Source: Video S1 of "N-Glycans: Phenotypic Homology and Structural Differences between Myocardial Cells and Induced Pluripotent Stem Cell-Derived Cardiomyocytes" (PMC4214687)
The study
The authors differentiate mouse induced pluripotent stem cells (iPSCs, made from C57BL/6 embryonic fibroblasts without viral vectors) into cardiomyocytes in vitro, and compare the N-glycans of undifferentiated iPSCs, the iPSC-derived cardiomyocytes and adult mouse heart tissue.

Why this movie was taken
It is part of the basic characterisation of the differentiated cells before glycan analysis. Cells were grown as embryoid bodies, plated on gelatin-coated dishes on day 5, and purified with glucose-free, lactic acid-supplemented medium; cells were used on day 16. The text cites the movie for iPSC-derived cardiomyocytes at room temperature and mentions no added drug for it. One greyscale-looking panel, apparently transmitted light, with no described marker; black bands above and below the image are empty. Which of the three iPSC lines (959A2-1, 959C1-1, 956F-1) is shown, the exact day of filming, the frame interval and the scale are not given.

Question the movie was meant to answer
Do the differentiated cells show any movement of their own, and if so, how is it distributed over the field and in time?

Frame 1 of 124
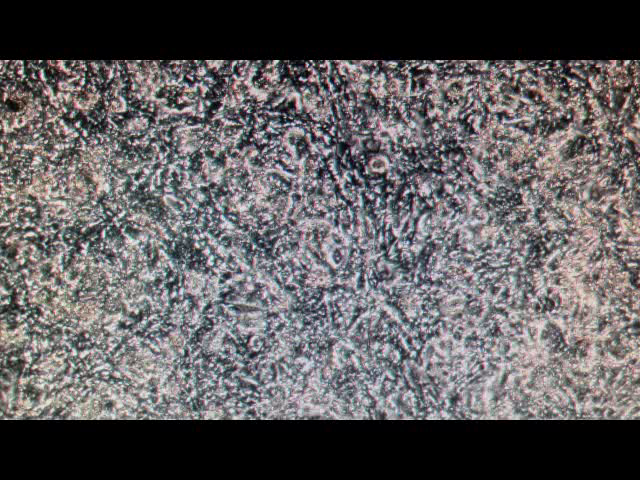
The system is a dense layer of cardiomyocytes derived from mouse iPSCs, which spread from plated embryoid bodies and were then selected metabolically. Without glucose, cells that depend on glycolysis, including leftover stem cells, starve, whereas cardiomyocytes can oxidise lactate in their mitochondria.

In cardiomyocytes generally, spontaneous depolarisation, driven by pacemaker currents and calcium cycling, opens L-type calcium channels. The entering calcium triggers further release from the sarcoplasmic reticulum, and calcium binding to troponin lets myosin pull on actin until SERCA and sodium-calcium exchange restore rest. Gap junctions pass the depolarisation on, so a coupled sheet can beat together, while poorly coupled islands keep separate rhythms. With no drug mentioned, any rhythm should be the cells' own, probably slowed by room temperature.

Here the cells form a nearly continuous, crowded layer. Refraction at cell edges and granules gives the contrast, and individual borders are hard to follow. Elongated cells or bundles run roughly parallel through the central region, while elsewhere orientation is mixed; a few rounded, bright-rimmed profiles may be loosely attached or dying cells. Sarcomeres are not resolved, so shape alone cannot separate myocytes from remaining fibroblast-like cells. One frame cannot show whether the layer is contracted or relaxed; this is the positional reference for later movement.

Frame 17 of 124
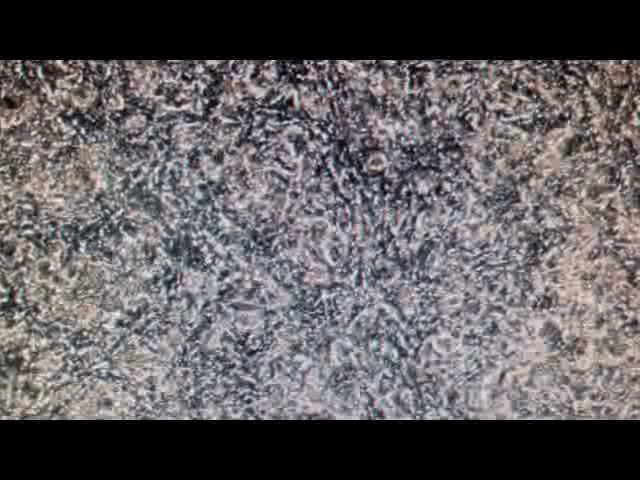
The cardiomyocyte layer contracts once in this interval and is partly relaxed again by its end. It first settles until about frame 9, perhaps finishing an earlier relaxation. Tissue around the spindle-shaped cell then starts to shorten near frames 10 to 11, and tissue around the branched profile follows at frames 13 to 15. Most spots move by only a fraction of a percent of the field width, but the pattern is local and reverses, whereas the slow drift carries all cells the same way. The branched profile's head loses its dark centre and turns brighter at frames 13 to 17, probably because the cell thickens or tilts as it shortens.

In cardiomyocytes, a fast pull followed by slower recoil fits abrupt calcium release driving myosin, then SERCA and sodium-calcium exchange clearing calcium. The bright-rimmed rounded cell is hardly displaced, so it may be passive. The loss of granular detail is compression, not loss of organelles. One beat does not establish a rhythm.

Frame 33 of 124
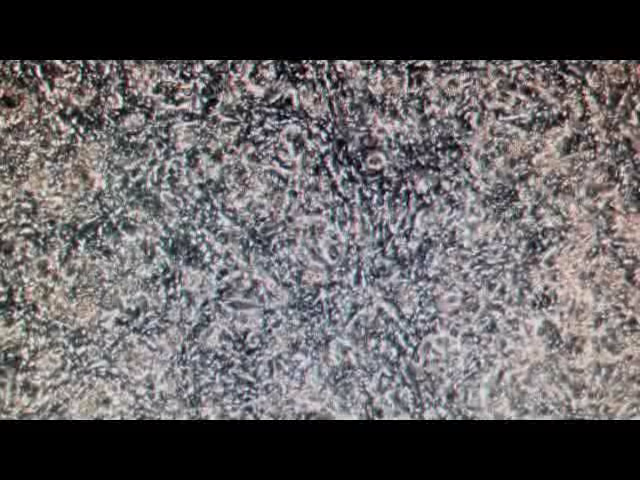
The cardiomyocyte layer finishes relaxing by about frames 20 to 22, rests, and then contracts a second time. Tissue around the spindle-shaped cell shortens abruptly at frame 28, and tissue around the branched profile follows at frames 31 to 32. At frame 33 the spindle side is already letting go while the other side remains largely contracted. The branched profile's head again changes from a dark centre to a brighter one from frame 31, as it did in the first beat.

The pause before this beat would be diastole, with calcium cleared from the cytosol while pacemaker depolarisation builds. The two peaks lie about 17 frames apart, which suggests a recurring beat. The same side leads both times, so excitation probably enters there and spreads through gap junctions, although the movement shows only mechanical order. The abrupt sharpening of detail near frame 25 is a compression refresh and comes before the contraction.

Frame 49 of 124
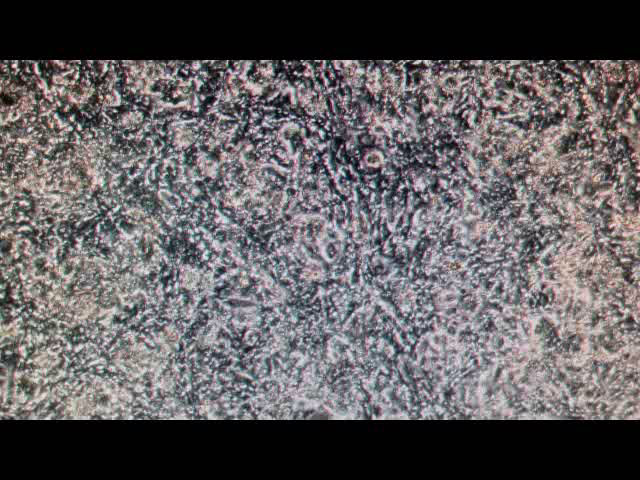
The cardiomyocyte layer relaxes from its second beat by about frame 38, rests, and contracts again. The third contraction starts near frames 43 to 45 around the spindle-shaped cell and peaks near frame 47; tissue around the branched profile joins at frames 46 to 50. At frame 49 that later side is still contracted, while the side that led is about halfway back.

The branched profile follows this cycle: its centre is dark under a bright cap by about frame 36, then turns brighter again at frames 46 to 50. The bright state therefore goes with contraction and the dark-centred state with rest, probably because shortening changes the cell's thickness or tilt. Its return during a beat is hard to explain by compression, since the refreshes come every 12 frames and these beats about every 16.

Three contractions at similar spacing, with no drug mentioned, make a spontaneous rhythm likely: pacemaker depolarisation fires, released calcium drives shortening, and calcium removal ends it.

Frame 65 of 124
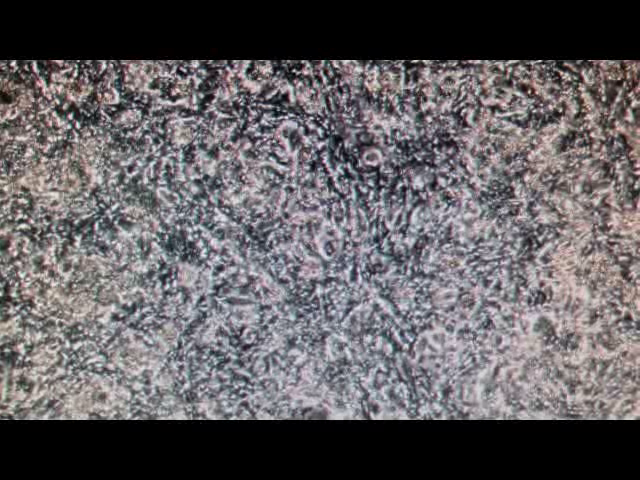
The cardiomyocyte layer relaxes from its third beat by about frame 54, rests, and is at the height of a fourth contraction at frame 65. Tissue around the spindle-shaped cell pulls in first, at frames 60 to 61; tissue around the branched profile follows at frames 63 to 65, when that profile's head again turns brighter. The order repeats that of earlier beats, with a lag of two to three frames across the layer.

Movement converges on many separate patches, while the tissue between them stretches or barely moves. The largest displacement lies beside the oval cell, at the edge of the parallel bundles. This fits islands of contracting myocytes pulling on quieter or stiffly anchored neighbours, all triggered by one spreading excitation. The bright-rimmed rounded cell hardly moves with the beat.

Each pause probably reflects cytosolic calcium kept low while pacemaker currents bring the leading cells back to threshold. The softening of detail near frame 63 is compression.

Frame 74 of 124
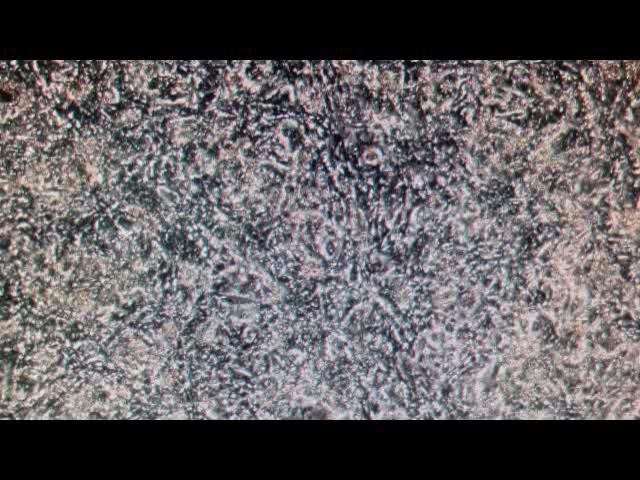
The cardiomyocyte layer completes its fourth relaxation in these frames. The spindle side has recoiled halfway by about frame 66 and the side around the branched profile by about frame 69; nearly all displaced patches are back in their resting places by frames 72 to 74. The branched profile regains its dark centre under a bright cap by about frames 69 to 70, before detail sharpens across the layer at frame 73. That order separates relaxation from the compression refresh.

The side that contracted first also relaxes first, as expected when each region runs through its own calcium transient after being triggered in turn. SERCA and sodium-calcium exchange lower calcium, myosin lets go of actin, and elastic recoil restores the cells' positions. The decline takes longer than the rise, the usual asymmetry of a cardiomyocyte twitch, in which calcium release is faster than removal. The movement is spread over many patches, so this is a beat of the layer rather than of one small group.

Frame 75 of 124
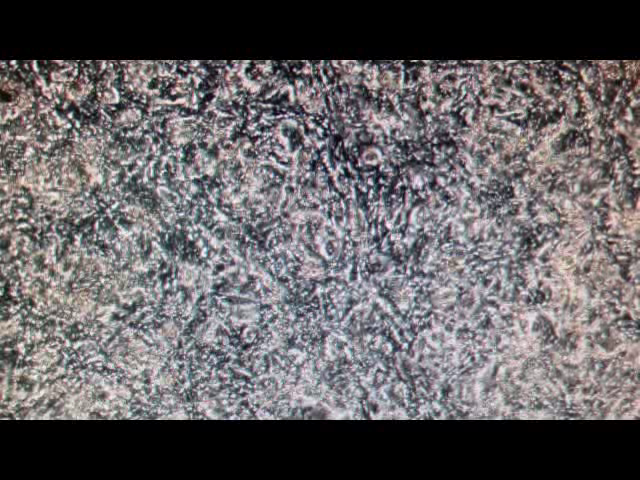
The cardiomyocyte layer is at rest in this single-frame step. The patches that pulled during the last beat hold their relaxed positions, with at most a faint change near the spindle-shaped cell, and the branched profile keeps the dark centre and bright cap that mark rest. The slight softening of granules is compression.

This is the pause between beats, when cytosolic calcium is low and few cross-bridges pull, while pacemaker currents in the leading cells probably move the membrane back toward threshold. About ten frames have passed since the last peak, and earlier peaks were some 15 to 18 frames apart, so stillness here is expected and does not mean the cells are quiescent.

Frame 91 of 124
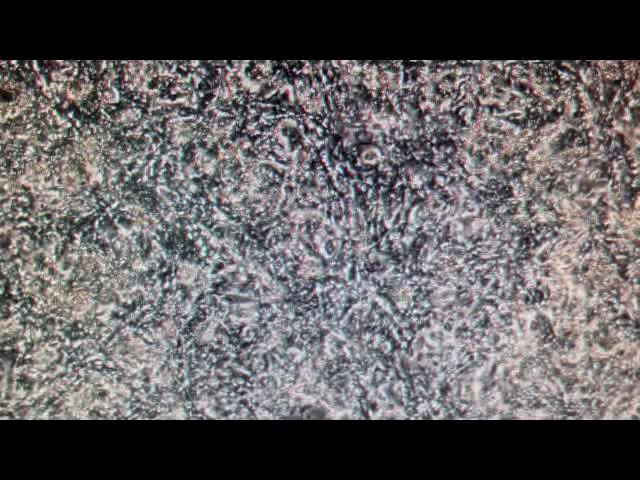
The cardiomyocyte layer completes a fifth beat in this interval and is back at rest at frame 91. Tissue around the spindle-shaped cell shortens at frames 77 to 79, and tissue around the branched profile follows, reaching its peak at about frame 82. The branched profile's head turns brighter at frames 78 to 82 and regains its dark centre by about frame 84. Displaced patches return to their resting places by frames 86 to 88 and then stay there.

This beat spreads more slowly than some earlier ones, with about three frames between the peaks of the two sides. That could reflect uneven coupling between islands, or simply coarse frame timing. The same side leads, so the pacemaking region probably lies on or beyond the spindle-cell side.

The small changes in rim brightness at frame 91 fall within the pause and are not a new beat. The slow shared shift of all cells continues underneath and is stage or camera drift.

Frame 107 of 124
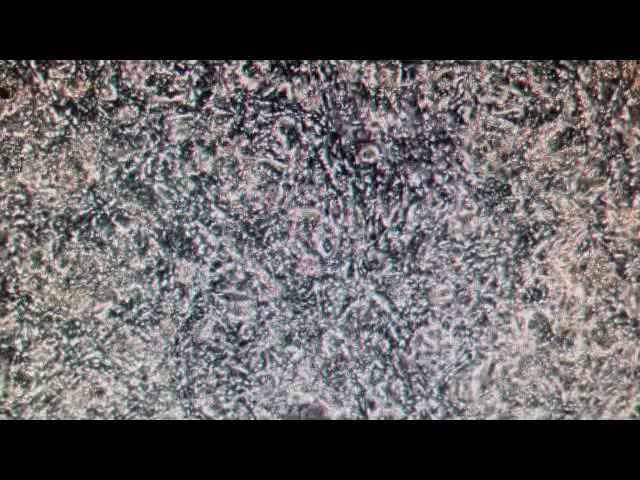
The cardiomyocyte layer makes its sixth beat in this interval and has relaxed again by frame 107. It is still resting at frame 91; tissue around the spindle-shaped cell begins to shorten at frame 93, the rest joins at frames 95 to 96, and the peak falls at about frame 97. The branched profile's head brightens at frames 96 to 98 and its dark centre is back by about frame 102. Recoil is half complete near frames 100 to 101 and nearly finished by about frames 103 to 105.

The rise takes about four frames and the recoil about eight, in keeping with fast calcium release and slower removal by SERCA and sodium-calcium exchange. A compression refresh at frame 97 coincides with the peak, but the pull starts before it and recoil continues after it, so the refresh cannot account for the movement. Six similar contractions at nearly even spacing, again led from the spindle side, now make a spontaneous, coordinated rhythm well supported.

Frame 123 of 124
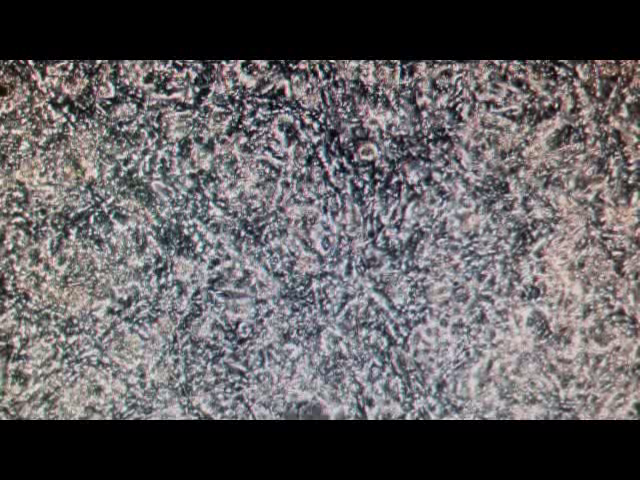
The cardiomyocyte layer makes its seventh beat near the middle of this interval and has largely relaxed by frame 123. It rests until about frame 109. Tissue around the spindle-shaped cell then starts to shorten at frame 110, tissue around the branched profile follows at about frame 113, and the contraction peaks at frames 113 to 115. The branched profile's head brightens at about frames 113 to 117, then its dark centre returns. Recoil is half complete at about frame 118 and nearly finished by frame 121.

The same patches move in the same directions as in earlier beats, which fits a fixed network of coupled myocytes driven repeatedly from one side, rather than wandering independent foci. The peaks remain about 16 to 17 frames apart, so the pacemaker keeps a fairly steady rate over the recording.

The detail change near frame 121 is a compression refresh, and the unequal shifts by frame 123 reflect drift with slight rotation or scaling, not a new beat.

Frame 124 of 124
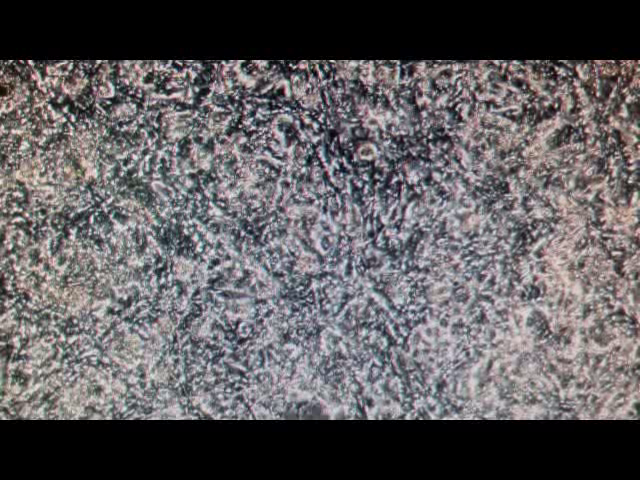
The cardiomyocyte layer is at rest in this last single-frame step: the patches that beat keep their relaxed positions, the branched profile has its dark centre, and granules soften slightly through compression. About ten frames have passed since the last peak, so an eighth beat is not yet due.

Over the whole movie the layer beats seven times, about every 16 to 17 frames, with little change in size or form. Each contraction begins on the spindle-cell side, crosses to the side of the branched profile and rounded cell in one to three frames, and reverses more slowly than it rose. Many patches pull in together while tissue between them stretches or stays still.

With no drug mentioned, this is best explained by spontaneous pacemaking spread through gap junctions: calcium release engages myosin, and SERCA and sodium-calcium exchange end each beat. A slow shared drift of the field is larger than the beating movement and is not part of it.

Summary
The layer comes from mouse iPSCs, differentiated and selected in lactate medium, which cardiomyocytes can oxidise. In cardiomyocytes generally, spontaneous depolarisation admits calcium, the sarcoplasmic reticulum releases more, and myosin pulls on actin until SERCA and sodium-calcium exchange restore rest. Gap junctions can spread the beat, and room temperature probably slows it.

Here the crowded layer kept its structure and beat seven times, with peaks near frames 14, 32, 47, 65, 79, 97 and 114. Each contraction rose in about four frames and took about eight to recoil. The movement is small, mostly a fraction of a percent of the field width and largest beside the oval cell. It lies on top of a much larger slow drift shared by all cells, with slight rotation or scaling, probably from the stage or camera. The head of the branched profile turned brighter in each contraction and regained its dark centre at rest. Detail across the image refreshes every 12 frames through compression, which does not match the beat. The frame interval is unknown, so I cannot give a rate.

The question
Yes: the differentiated cells move on their own. After drift is removed, the layer contracts and recoils about every 16.5 frames, with intervals of roughly 15 to 18 frames, and the same period appears in all parts of the field. Similar movement is absent when resting stages before and after the beats are compared. In space, contraction is spread over many separate patches: about a third of the field moves clearly, while tissue between patches stretches or stays nearly still. The patches share one rhythm. The spindle-cell side leads in all seven beats, and the side of the branched profile and rounded cell follows by about one to three frames, so a mechanical wave crosses the layer in a consistent direction. No drug is mentioned, so spontaneous pacemaking is the best explanation; the movie does not report voltage or calcium.

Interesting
1. One side leads every beat. A pacemaking region may lie on or beyond that side, with gap junctions carrying excitation across. Confidence in the order of movement is high, but lower for the electrical route: in human iPSC-derived sheets, excitation spread in one direction while contraction started at multiple sites (PMC7511828). Fast voltage or calcium mapping, before and after a gap-junction blocker, would test this.

2. Contracting patches alternate with stretched or quiet areas, and the strongest pull lies beside the oval cell at the edge of the parallel tract. The patches may be myocyte islands among fibroblast-like cells, or weaker myocytes may be stretched by stronger neighbours. I am fairly confident of the pattern, but not of cell identity. Matching the motion map to troponin T, vimentin and connexin 43 staining would decide; comparing cultures before and after lactate selection would show whether selection removes the quiet areas.

3. The bright-rimmed rounded cell drifts with the field and never detaches, but hardly moves with the beats. It may be a dying cell still attached, or a living, poorly spread one that is weakly linked to its neighbours; confidence is low. Viability dye, caspase staining and troponin T would distinguish these.

